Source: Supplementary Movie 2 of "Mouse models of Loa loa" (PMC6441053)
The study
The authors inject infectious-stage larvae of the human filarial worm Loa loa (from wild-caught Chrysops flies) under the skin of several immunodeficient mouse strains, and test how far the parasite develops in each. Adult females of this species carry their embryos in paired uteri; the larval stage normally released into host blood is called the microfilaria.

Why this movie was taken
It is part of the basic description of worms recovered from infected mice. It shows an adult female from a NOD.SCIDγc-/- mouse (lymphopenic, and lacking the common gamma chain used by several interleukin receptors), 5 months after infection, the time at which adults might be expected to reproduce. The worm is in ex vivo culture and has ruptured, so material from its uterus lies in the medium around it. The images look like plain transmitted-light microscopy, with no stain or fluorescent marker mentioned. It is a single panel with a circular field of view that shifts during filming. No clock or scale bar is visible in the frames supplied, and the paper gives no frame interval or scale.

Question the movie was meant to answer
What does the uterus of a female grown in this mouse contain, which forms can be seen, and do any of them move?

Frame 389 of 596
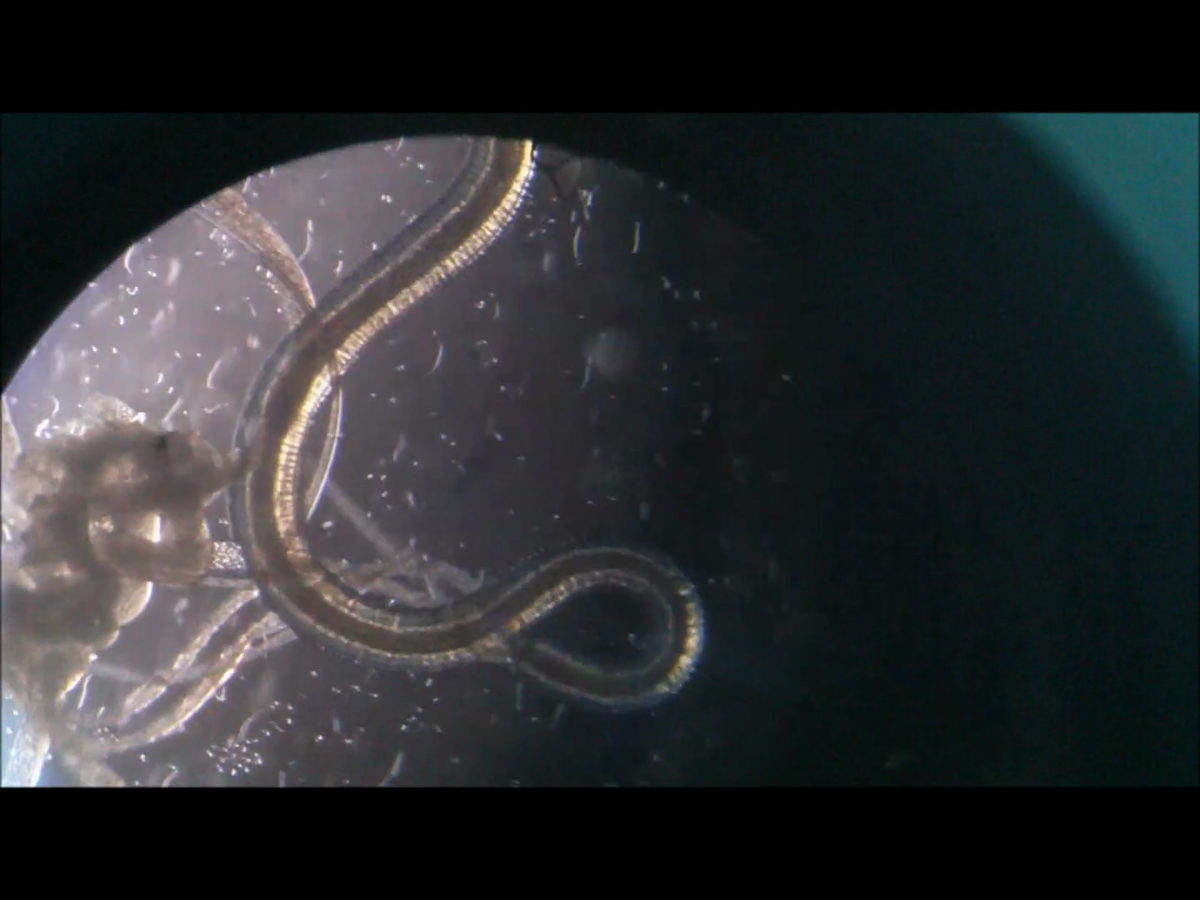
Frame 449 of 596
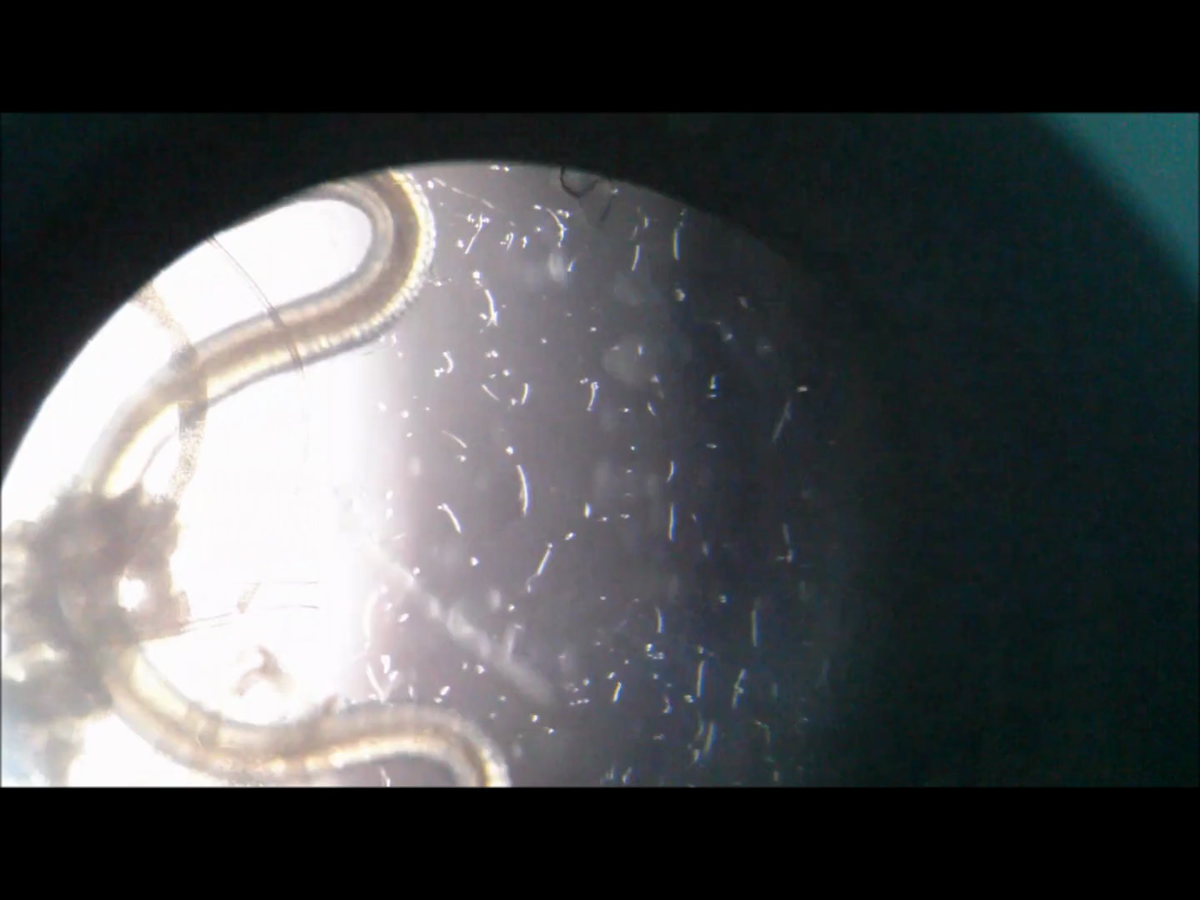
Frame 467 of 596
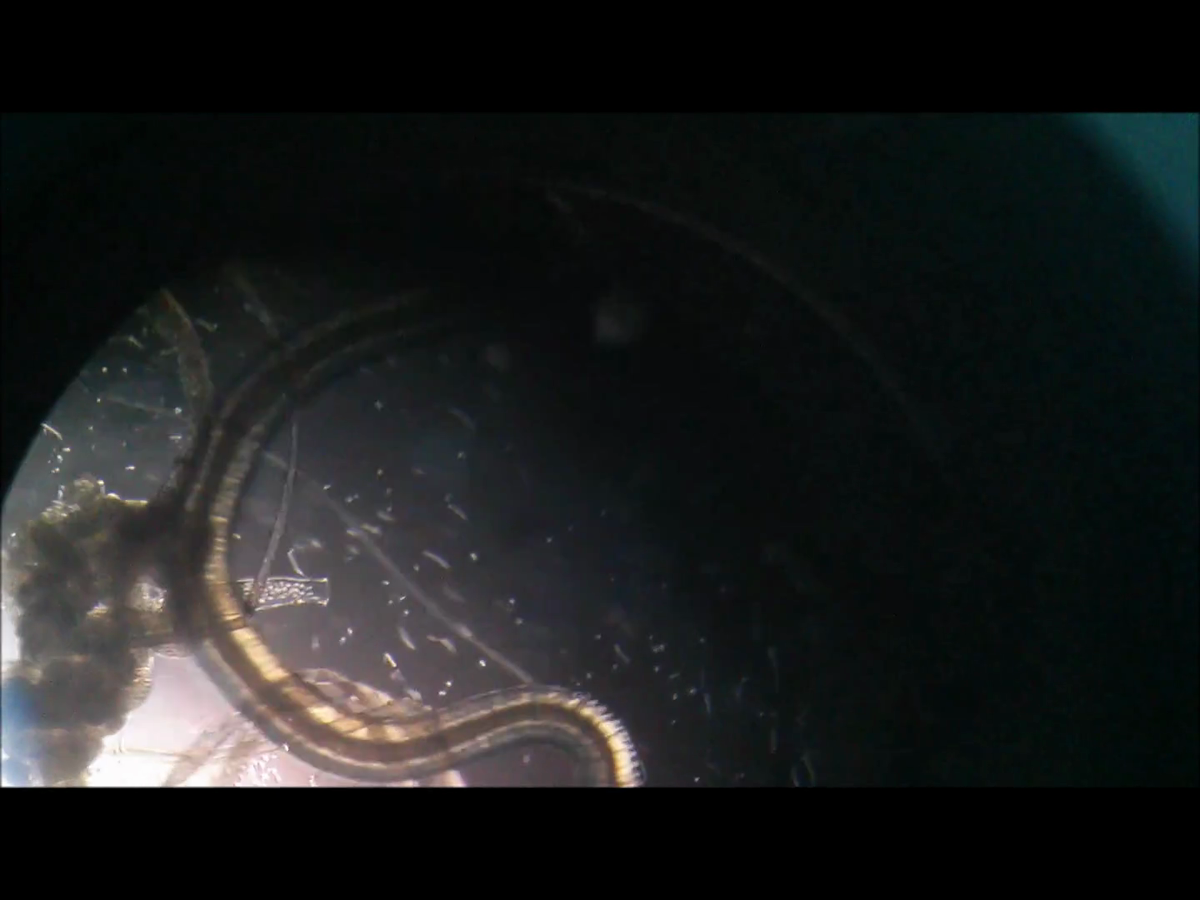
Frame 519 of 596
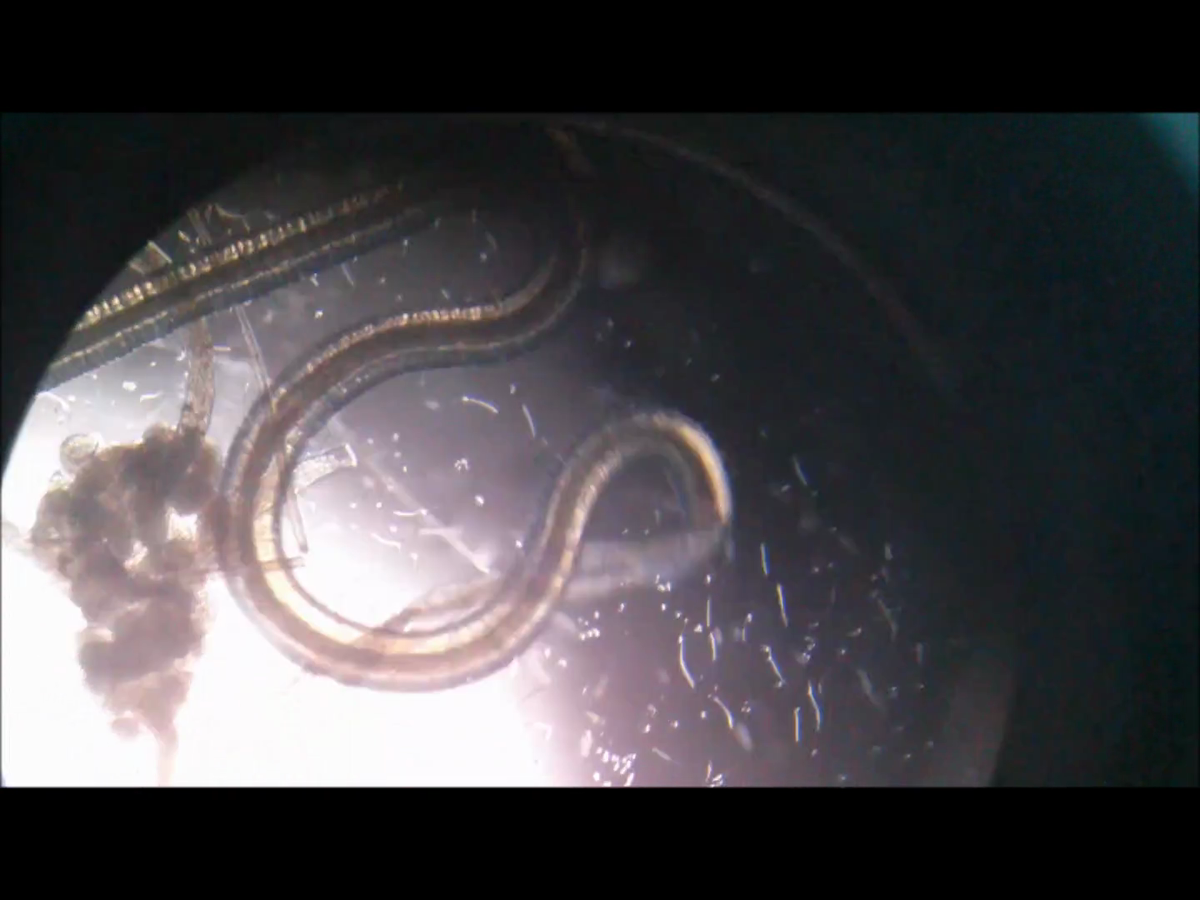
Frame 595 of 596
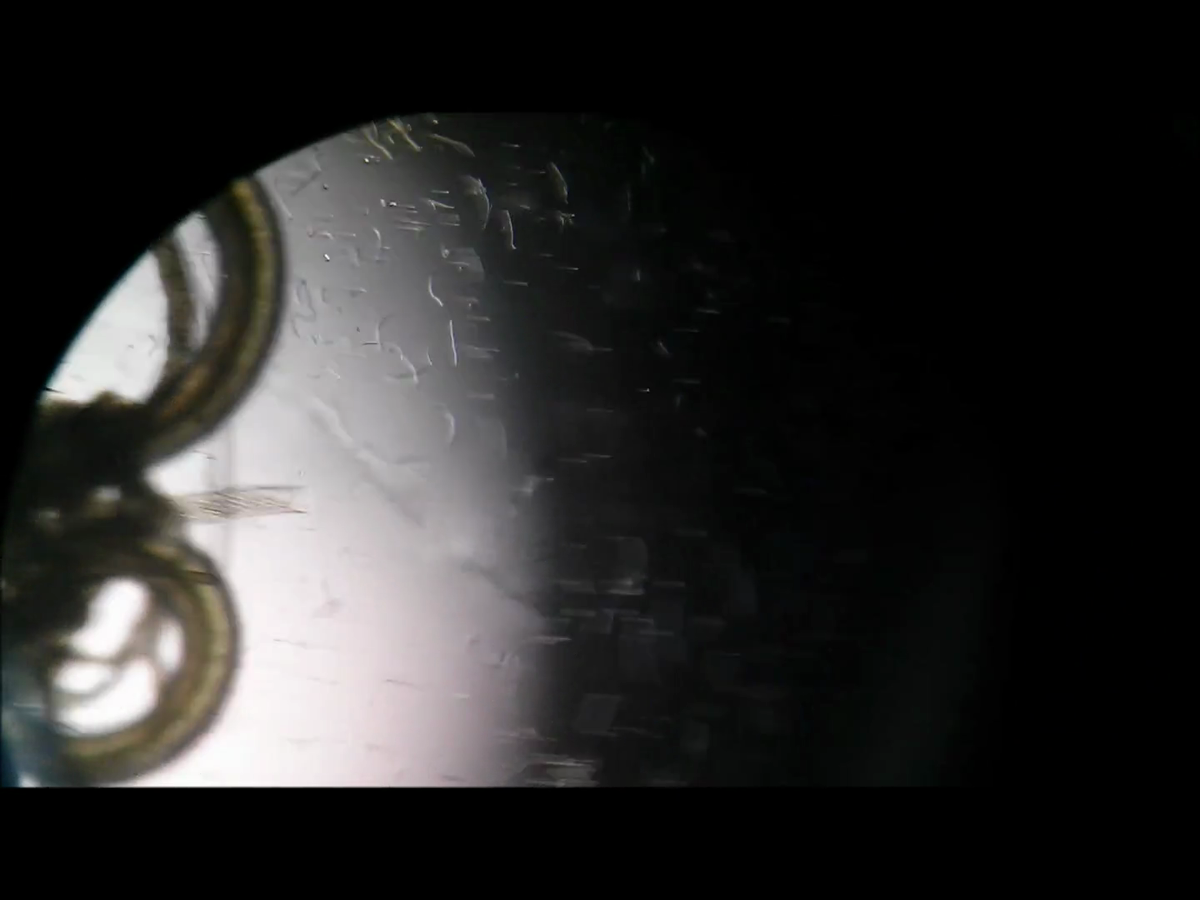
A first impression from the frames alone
The female forms a tight crook right beside an end that looks broken. The dark banded body stops bluntly and pale strands trail from it (442, 519, 527, 561), yet the stretch just behind this end folds into its tightest crook at 519-527. Nematodes generally bend by longitudinal muscle working against pressurised body fluid, so an open break should weaken bending most at that point. By inference, the break may be pinched or sealed, pressure may be held locally, or this may be a natural end with prolapsed tract. Elastic recoil of a pressureless body wall, or a pull from the attached strands, could also contribute.

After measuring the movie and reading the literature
Torn Loa worm still curls near the tear
One female eye worm that looks torn through, with organ tubes hanging from the end, keeps a tight curl a few body widths from the tear, but whether muscle, springy body wall, the trailing tubes or contact holds the curl cannot be told from the film.

The deciding tests (dye entry, a paralysed comparison, close imaging of the end) cannot be run on this film. What follows is one worm in one movie, and its cause is inferred.

A female Loa loa lies among embryos that have spilled from her uterus. One end is square-cut, and at least three pale tubes plus a short stump hang from it (529-541); later the wall ends in a squared edge with pale tissue coming out (548-559). The legend calls the female ruptured. A torn end is far more likely than a natural opening with prolapsed tract.

Near this end the body makes a crook. In five of five traced frames its radius is 58-69 px, roughly 1.1-1.4 body widths, against 96-147 px for the three other bends traced by hand. Two parts of the first reader's wording fail. It is not the tightest moment: a ring trailing similar strands, probably the same end, measures 49-50 px in two of three frames (194, 199). And the bend is strongest a little behind the tear: in six of seven frames the last two body widths turn less than the next two, though the tip values are noisy. Weaker bending at the tear is what the reader's pressure argument predicts, so the supposed conflict largely fades.

Could the strands pull the end round? At 531 one strand is nearly straight, and the distance from tip to the clump it runs toward stays at 357-404 px over 523-533, so a pull cannot be excluded there. Four of five traced strand shapes are bowed, all at 541-559, while the crook persists. A completely fixed shape is unlikely: the turn 200-300 px from the tip is 81 degrees at 389 and 418 but 5-25 at 519-533. Yet the crook hardly changes within 519-533, and drag or contact could reshape a soft body over the longer interval. Background registration was too poor to help. The wall narrows to about 40 px from 50-57 px without collapsing, which fits a stiff wall or some retained pressure.

End coils are ordinary: intact-looking worms in Movie 1 form them. In print, puncture is quoted as having a modest mechanical effect in C. elegans, though that paper's own data favour pressure; opened Ascaris flaps contract; C. elegans bends behind a severed nerve cord.

The passages read, Fig. 1 and the supplement text do not discuss the crook. The likely reading is ordinary: a torn worm still curls near its tear by muscle and wall elasticity.

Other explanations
- Elastic recoil or fixed contraction alone (about 18%). For: radius stays 58-69 px in 5 of 5 crook traces; same sense of turn in 7 of 7 traces (ring excluded, its direction is uncertain). Against: proximal turn falls from 81 to 5-25 degrees.
- Pull by attached strands (about 10%). For: upper strand straight at 531, running toward a clump on the body; tip-to-clump distance 357-404 px. Against: 4 of 5 strand shapes bowed, all later (541-559), with the crook still there.
- Break pinched or sealed, holding pressure locally (about 9%). For: wall not collapsed, slight narrowing. Against: several tubes pass through the end. Not resolvable here.
- Contact with the tangle, hairs or the overlying body loop (about 5%). For: overlap at 533-564. Against: the crook lies clear of the body loop at 519-523.
- Natural end with prolapsed tract (about 3%). Against: squared edge, at least three tubes and a stump; legend says 'ruptured'.

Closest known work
Nearest opened: PMC10978802 (passages). Same: how far nematode mechanics depend on internal pressure, quoting Park 2007 on puncture. Differs: C. elegans, indentation stiffness rather than bending, and it argues that pressure matters more. What is left as new is only the example: one torn filarial female curled near a tear.
- PMC5780042 (passages). Same: bending recovers just behind a nerve-cord cut; coiled tails after DB neuron loss. Differs: nerve cords lesioned by laser; nothing read says the body wall is opened.
- PMC4334517 (passages). Same: opened Ascaris flaps contract. Differs: drug-evoked tension.
- PMC6779273 (passages). Cut Brugia sections opened as muscle flaps for patch-clamp; no bending measured in the passages read.
- Five of the eight searches covered cut, ruptured or strip-preparation worms or dissected filariae, and one covered Loa. No title returned describes posture at a torn filarial end; weak evidence of absence.

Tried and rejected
- Duplicate or spliced frames: no near-identical neighbours. Large jumps mix illumination, camera and worm motion.
- Background registration as proof of self-motion: errors 0.42-0.98; the 73-px shift for 194-199 is almost certainly a mis-registration.
- Strand pull as ruled out: dropped, because sag was not measured at 519-527 and the strand is straight at 531.
- Granular tubes at 102-289 as strands of this end: wide extruded tubes, probably uteri; connection not traced.
- Ladder-patterned rods at 541-564: probably mouse hairs (by eye).
- Whether the free end at 276-291 is this worm's other end: not settled.
- Wavy outer edge at 548-556: may be loose cuticle or the bosses normal in Loa; not used.

